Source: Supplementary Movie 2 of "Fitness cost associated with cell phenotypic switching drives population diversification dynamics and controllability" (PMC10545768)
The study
The authors follow how genetically identical bacteria and yeast diversify into different phenotypes, using GFP reporters, automated flow cytometry in continuous cultures, single-cell microfluidics and simulations. They ask how switching relates to its cost for growth.

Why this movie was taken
Flow cytometry gives only population snapshots, so budding yeast (S. cerevisiae CEN.PK 113-7D) with a chromosomally integrated Pglc3::eGFP reporter were filmed in a microfluidic chamber (80 µm x 80 µm x 850 nm, 30 °C). glc3 is involved in glycogen accumulation; its promoter serves as a general stress response reporter. Defined medium with 1 mM glucose is perfused constantly; a companion movie uses 0.1 mM. Single panel: phase contrast (grey) overlaid with GFP (green, brighter with more reporter). 100x objective. The movie has 25 frames; GFP images in these experiments were taken hourly, but the movie's exact interval and start time are not stated. No clock or scale bar is visible.

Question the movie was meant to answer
At this constant glucose level, how do reporter signal and growth behave over time in individual cells of a microcolony?

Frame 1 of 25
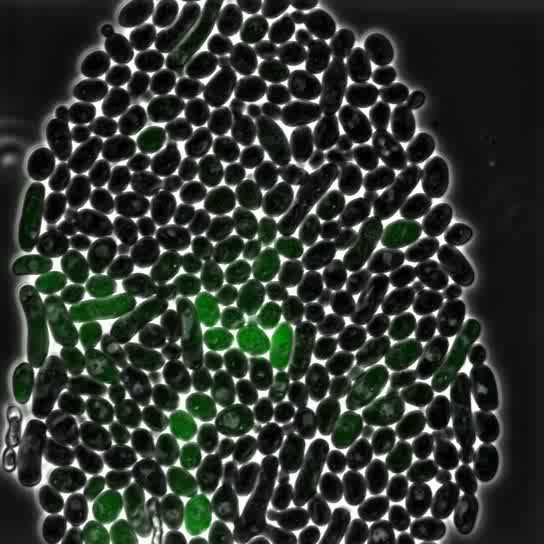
These budding yeast grow as a one-cell-thick microcolony, fed by glucose that must pass from the perfused medium between tightly packed, consuming neighbours. Each genetically identical cell can spend that carbon on budding or partly on reserves and protection. GLC3 encodes the glycogen-branching enzyme, and in other work its promoter responds to the general stress factors Msn2/4 when glucose signalling through PKA falls. Pglc3::eGFP therefore reports entry into a stress-responsive, storing state. Because eGFP is usually stable and is lost mainly by dilution during growth, brightness also records a cell's recent past. The experiment asks whether, at a constant 1 mM glucose, cells switch this program on and what happens to their growth.

The colony is already several hundred cells large and split: most cells have little reporter, while a minority are strongly induced, often beside nearly dark neighbours. The brightest sit in the interior and lower part, whereas most rim cells are dark and several carry small buds, consistent with growth there. Local glucose depletion could explain this patchiness, but so could inheritance of eGFP within lineages; one frame cannot separate them. Some cells are markedly elongated, possibly a nutrient-limitation response, and a few pale, shrunken ones at the margin are probably dead.

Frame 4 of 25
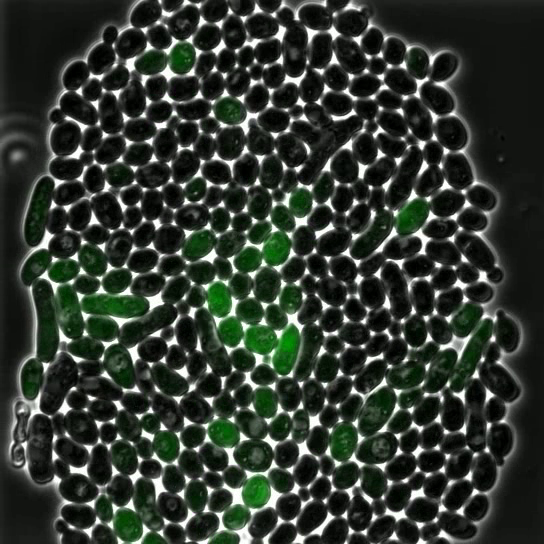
The colony keeps growing while individual cells switch on the stress program. Dark cells and their progeny push the colony outward: cells above the bright centre are carried up and those below it down, while small buds persist at the rim and between inner cells. The central bright cells hold their signal and hardly change in size, as expected if slow growth limits eGFP dilution.

New reporter also appears. A faintly lit cell in the upper colony brightens steadily as the flow carries it along. Another, almost dark at first, becomes clearly lit between nearly dark neighbours, and an ovoid cell toward the right rim intensifies without an obvious bud. Rising signal requires fresh synthesis, so inheritance alone cannot explain the pattern. Such isolated activation argues against a simple depleted core, although local glucose could still raise the odds. Probably each cell crosses a PKA–Msn2/4 threshold at its own time, with eGFP maturation delaying the visible signal.

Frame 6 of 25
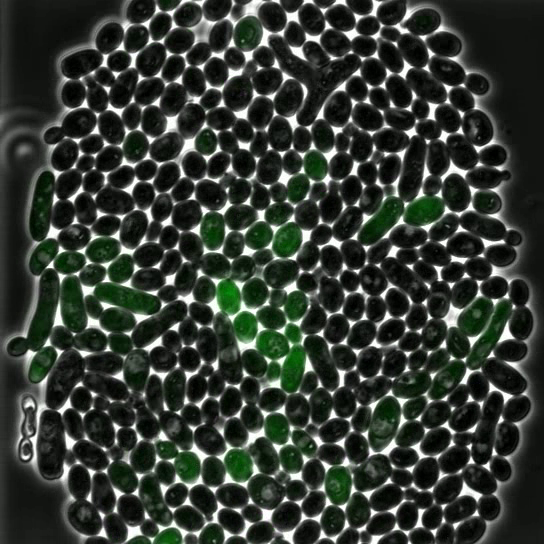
The colony's growth now transports both states, and reporter can be lost as well as gained. Dark cells above the centre have been carried far upward and those below downward, so the bright pair near the top and a very bright cell near the bottom have left view; losing them is not switching off. The central bright group has barely moved, since it sits where the flow diverges.

A dim, elongated cell beside the bright ovoid on the right lights up and stays lit. At the left rim, a faintly lit elongated cell starts a bud that enlarges and looks nearly dark, so partial induction does not block budding. Small lit cells against the central bright ones are probably their buds, so slow growth there may not be arrest.

Other cells lose signal abruptly. A cell just above the central group, which had brightened steadily, drops by nearly half in one frame without changing size, and the elongated cell left of the centre, after a one-frame rise, falls by more than half. The brightest central cell loses only about a tenth. A slight general dimming may contribute, but neither exposure nor dilution explains such unequal losses. Turnover or quenching is possible: in other work yeast cytosol acidifies by about one pH unit when glucose runs out (PMC6516148), and eGFP, with a pKa near 5.9 (PMC4207750), would then dim.

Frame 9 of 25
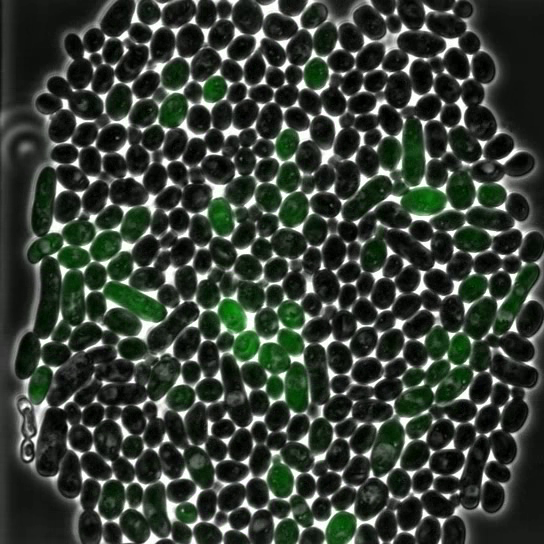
Cells keep switching on the stress program while others lose it, partly by growth. In the upper colony, an almost dark cell lights up within one frame beside a dim one that brightens and then holds its signal. On the right, a dark elongated cell and a faint rim cell brighten, and several cells nearby gain reporter. Activation this close to the perfused edge further weakens the idea of a purely starved core, although local depletion could still contribute.

The elongated cell beside the bright ovoid on the right loses about half its signal in one frame and stays dim while the ovoid brightens, so exposure cannot explain it. It shows no matching growth, so dilution is unlikely to be the main cause there. At the left rim, the budding elongated cell also dims as its dim daughter enlarges, which does fit promoter output falling behind dilution.

The brightest central cells stay lit and nearly in place. Mostly dark growth carries the branched cell and some lower bright cells out of view.

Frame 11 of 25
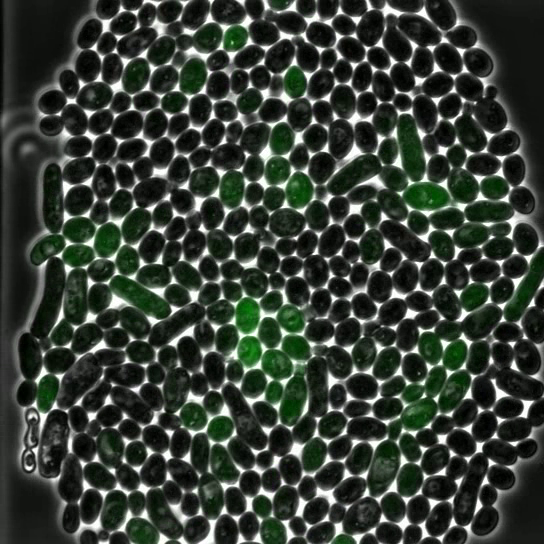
Neighbouring cells now run the stress program in opposite directions, so this state is adjusted cell by cell rather than set for a whole zone. Above the central bright group, a strongly lit ovoid cell loses nearly half its signal in a single frame and stays low, while in that same frame a dimmer cell only a few cell widths away nearly doubles and becomes the stronger of the two; a smaller cell just above it also gains reporter. A shared change in glucose or exposure cannot easily explain both.

The fading cell keeps the same size, so dilution by its own growth is ruled out. Export into an unseen bud, turnover or quenching of eGFP could contribute, and I cannot assign the small dark cells beside it. Another bright cell in the lower colony also dims as it is pushed outward.

Activation continues below the centre, where a nearly dark cell becomes clearly lit beside an already lit one. The brightest central cells largely keep their signal, suggesting sustained expression or slow dilution. Mostly dark cells still fill the colony and push others outward, so growth continues alongside the turnover of induced cells.

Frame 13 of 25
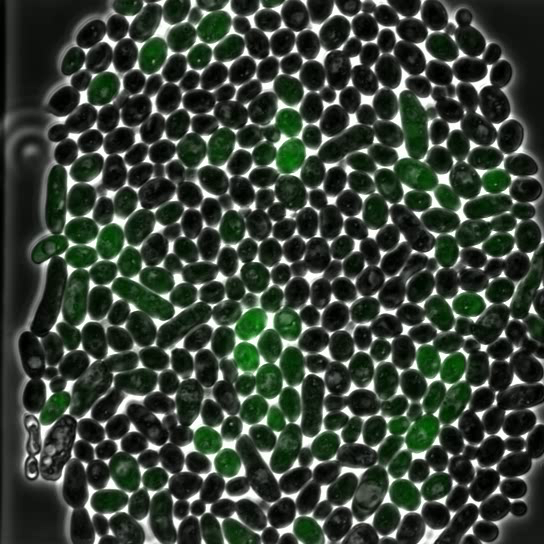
The stress program keeps turning over cell by cell, even between touching neighbours. In a short row of lit cells above the central group, the outermost dims while the next one brightens, and the third, after dimming for one frame, ends up strongly lit. The previously fading ovoid beside this row stays dim. Near the upper-left rim, a barely lit cell and several neighbours gain reporter together, so relatedness or a shared local environment may also bias switching.

High expression is often transient: the bright ovoid on the right, which had been intensifying, now fades. Several cells around the central group also dim, and only its two brightest cells clearly keep their signal. The right-hand ovoid enlarges by less than a tenth while it loses more signal than that, so dilution into its own growth is not enough; falling promoter output must be joined by eGFP passing into buds, turnover or quenching, and I cannot follow the daughters.

At the left margin, a large, nearly reporter-free cell beside the shrunken ones turns coarsely granular with a ragged outline. It is probably dying, without visible prior induction in this interval.

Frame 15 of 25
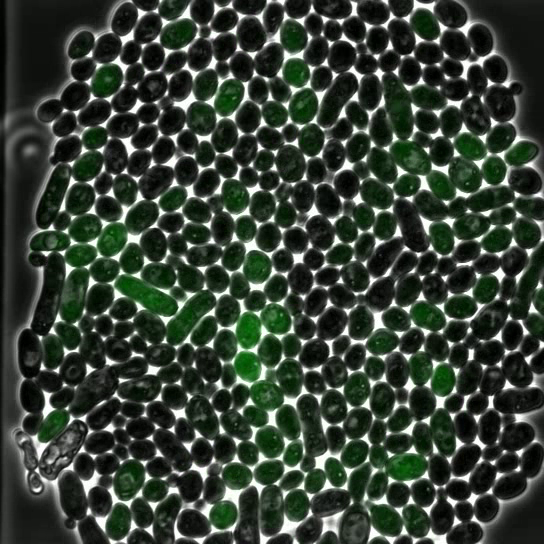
A single cell now re-induces the stress program, the first direct sign here that it is pulsatile. The ovoid above the central group that was strongly lit, then lost nearly half its signal and stayed dim, lights up again by the next frame to almost its former level, then partly fades, all at constant size. The strongest cell of the nearby lit row, which had itself dipped and recovered, fades mostly in that second step. Since the two brightest central cells stay strongly lit throughout, a general exposure change does not explain the loss. In other work, Msn2 and Msn4 enter the nucleus in stochastic, unsynchronized pulses under glucose limitation (PMC8149833), which could drive such bursts. Those pulses explain the rises better than the rapid losses, which still need turnover, quenching, focus or unseen buds.

Near the right rim, one bright cell fades while two neighbours gain reporter. Left of the centre, two elongated cells brighten together, one from nearly dark, consistent with shared lineage or surroundings. At the left rim, a small dark cell appears between the tip of a dark elongated cell and a lit one, probably a new bud of one of them. The granular cell stays crumpled and reporter-free, supporting death, while mostly dark cells keep pushing outward.

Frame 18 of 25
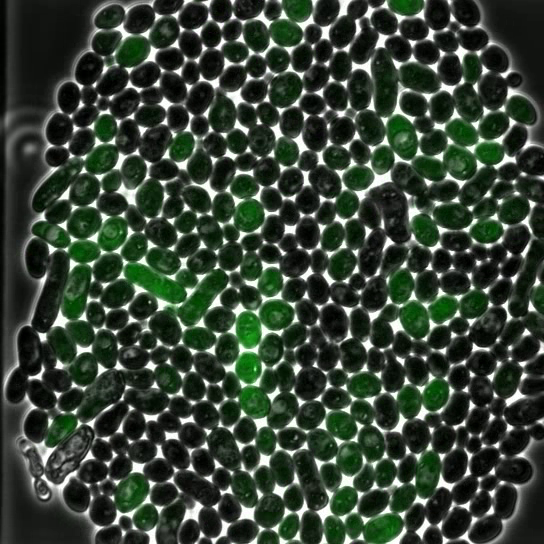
Stress-program activation now spreads through the interior while growth continues. The share of clearly lit cells climbs from about one in six to one in five, almost all of it away from the rim, where nearly every cell stays dark; glucose gradients of the kind measured in other yeast monolayers (PMC6624017) could favour this. At the left rim, the small dark cell beside the lit elongated one swells to nearly full size in three frames without visible reporter, and a new bud on a dark cell farther down does the same. A bud normally shares its mother's cytosolic eGFP, so the first is probably the dark neighbour's bud.

In the upper colony, a large, nearly reporter-free cell gains signal gradually while being pushed outward. Just above the central group, another becomes lit, mostly within one frame. On the right, two clusters of neighbours brighten, suggesting shared surroundings or lineage, yet a nearby rim cell dims.

The central pair still holds its signal, and the cell below it brightens, probably through renewed synthesis. A large elongated cell right of centre remains almost dark, so elongation and Pglc3 induction are not tightly coupled.

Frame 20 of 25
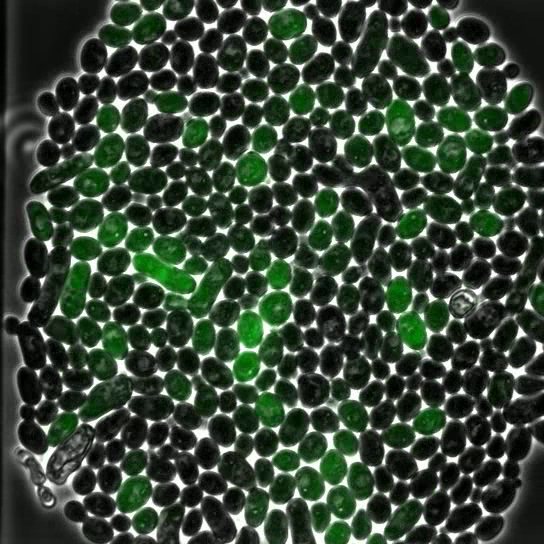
A stress-induced cell dies abruptly here, and its death erases its reporter without any dilution. Right of the centre, a moderately lit cell at the end of a row of three becomes a bright-edged, granular ghost within one frame and stays that way. I infer its identity from its nearly unchanged position; probably its membrane failed and eGFP leaked out. Because the earlier crumpled cell showed no prior induction, these two deaths give no consistent link between Pglc3 activity and dying.

The living cells keep diverging. The ghost's lit neighbour in that row fades while another cell nearby ends up brighter. Of the two elongated cells that brightened together left of the centre, one brightens further while the other dims, so shared surroundings do not keep them synchronized. A small lit bud now enlarges at the lower end of the dimming one, so an induced cell can divide and hand eGFP to its daughter, which may explain part of its loss. Above the centre, a large round cell carries its reporter upward while several nearby cells gain signal.

At the left rim, a dark bud enlarges rapidly and another emerges, both without visible reporter, so growth still proceeds mainly through uninduced cells.

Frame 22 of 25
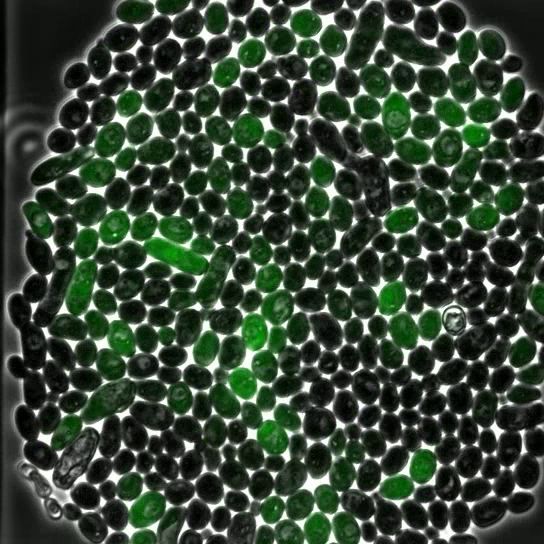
A strongly induced cell now divides, giving the clearest view so far of how growth can dilute the stress reporter. The large round cell above the central pair forms a small bud that enlarges while staying attached. The bud carries visible eGFP, as expected when cytosol passes through the bud neck, and the mother dims slightly, by roughly a tenth. A loss that small fits sharing with the growing bud, so no change in promoter output needs to be invoked yet. High Pglc3 activity therefore does not impose complete growth arrest.

Elsewhere, a moderately lit cell near the upper-right rim nearly doubles its signal within one frame and stays bright, and two neighbours brighten at the lower right while being pushed outward. Right of centre, one of two adjacent lit cells fades steadily while the other remains bright; the ghost beside them stays reporter-free. At the left and lower-right rims, buds enlarge without visible reporter, so uninduced cells still drive much of the expansion.

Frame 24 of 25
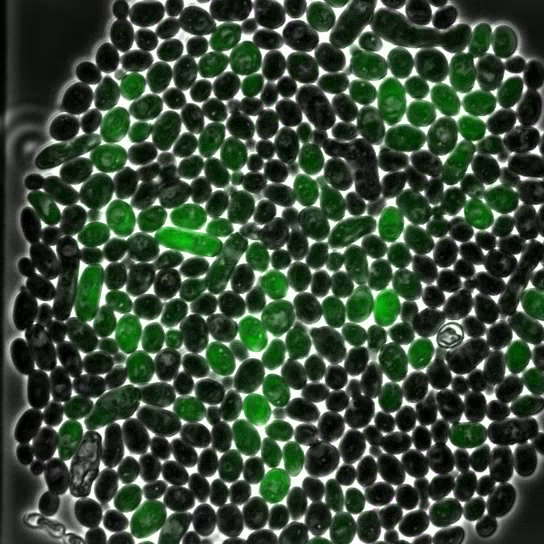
Another cell re-induces the stress program, supporting the pulsatile reading. The ghost's lit neighbour, which faded after the death beside it, gradually brightens again while the larger cell beside it fades. Just above, a nearly dark cell gains reporter within one frame and stays lit beside an already bright cell that intensifies. These opposite, closely spaced changes fit pulsatile promoter activity better than one shared nutrient signal.

In the upper right, dim cells brighten as their brightest neighbour dims, and a dim cell near the lower-right rim lights up while being pushed outward. The central pair stays lit but moves apart as surrounding cells grow. The budding round cell above it, carried toward the rim, drops by more than a third as its bud reaches about two fifths of the mother's area and about the same brightness. Sharing eGFP over this larger body accounts for more than half of the fall, with lower synthesis or faster loss needed for the rest. The ghost's contents have now shrunk inside a persisting wall, supporting death. Small dark buds at the left rim show that uninduced cells keep dividing.

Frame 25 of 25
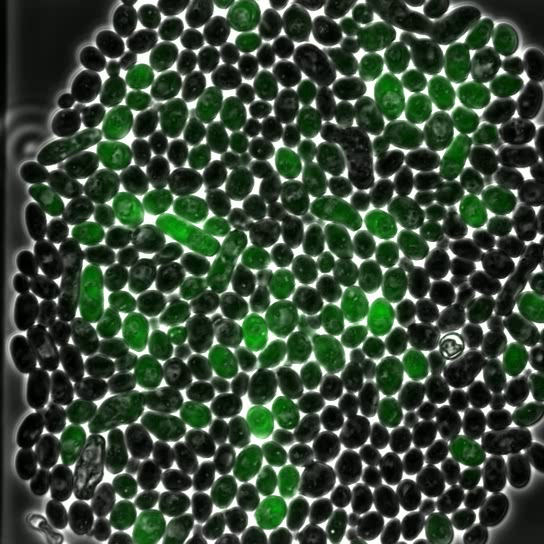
Cells are still switching on the stress program at the end, so the colony finishes as a changing mixture rather than a uniformly induced population. Left of the ghost, a large, nearly reporter-free cell with one tapered end becomes clearly lit within this single frame while hardly enlarging, which requires new eGFP made, maturing or unquenched. Higher up, an elongated cell also brightens as growth turns it, while the large curved cell above it stays dark, again separating shape from Pglc3 activity. The ghost's lit neighbour keeps brightening, whereas a bright ovoid beside that elongated cell dims slightly.

Across the movie, constant 1 mM glucose supply does not hold the colony at a fixed level: the share of clearly lit cells rises from about 8% to 26%, mainly in the interior, through asynchronous gains and losses, while mostly uninduced cells drive expansion. Noisy stress signalling, biased by local glucose or lineage as the colony stays crowded, probably explains this. Induction often accompanies slow growth but does not prevent budding; whether it causes the slowing, or follows it, cannot be told here.

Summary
These yeast divide glucose between budding and a stress-responsive, glycogen-storing state reported by Pglc3::eGFP. At frame 1 about 8% of some 290 cells are clearly lit, clustered around the centre and lower colony. Up to frame 11 gains and losses nearly balance: single cells light up in the upper and right colony while others fade. From frame 12 induction gains ground, to 17% lit at frame 15, 21% at frame 18 and 26% at frame 25. Most of the rise is interior (10% to 28%); the rim stays mostly dark and budding. Neighbours rise and fall out of step, and an ovoid cell lit at frame 9 and dim by frame 12 is re-induced at frame 14. A stress-induced cell dies abruptly at frame 19, and lit cells bud around frames 18 to 23. Cells followed along the outflow separate by roughly 12% per frame, so growth doubles the colony in very roughly six or seven frames and expels cells from view; the visible mixture reflects switching, growth and loss together. If frames are hourly, the movie covers about a day.

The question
The movie answers much of it. At constant 1 mM glucose supply, single cells gain and lose reporter asynchronously while the colony keeps growing, and the induced share roughly triples. Many lit cells enlarge little, whereas dark rim cells bud repeatedly (frames 18 to 24), so high signal tends to accompany slow growth, as reported for the Msn2-dependent stress protein Tsl1 (PMC6241136). It is not strict arrest: a partly lit cell buds by frame 6, a lit elongated one by frame 20 and a strongly lit one by frame 21. In the companion 0.1 mM movie all cells are lit and total cell area needs about 20 frames to double, so less glucose means more induction and slower growth, although that colony holds only a few cells. In the companion with alternating glucose, nearly all cells brighten and dim together, so cells can respond in synchrony when the supply changes; here they do not. The movie does not show whether slowing precedes induction, nor the glucose around inner cells.

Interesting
First, sustained and pulsatile expression coexist. Two central cells stay among the brightest for most of the movie, whereas the ovoid above them pulses and an elongated cell left of the centre falls by half, stays low and then triples. I am fairly confident of these tracks, less of the mechanism; imaging Msn2 localization with a destabilized reporter would test it.

Second, some cells lose about half their signal in one frame at constant size (frames 6 and 10). Dilution by their own growth cannot do this. Export into unseen buds, turnover, focus or a fall in cytosolic pH could; yeast cytosol acidifies when glucose runs out (PMC6516148) and eGFP dims in acid (PMC4207750), so some fades might even mark deeper starvation. My confidence is moderate that the losses are real and low for the cause; a pH-insensitive reporter, or a constitutive eGFP control with lineage tracking, would separate these.

Third, one death follows visible induction (frame 19), whereas another shows none (frames 12 to 13). Two cases cannot establish a relationship; propidium iodide with many tracked lineages would test it.

Fourth, induction accumulates inside while the rim stays dark. Glucose gradients form in other yeast monolayers (PMC6624017), so crowding may bias a noisy switch; a thinner colony or faster perfusion should flatten the pattern.

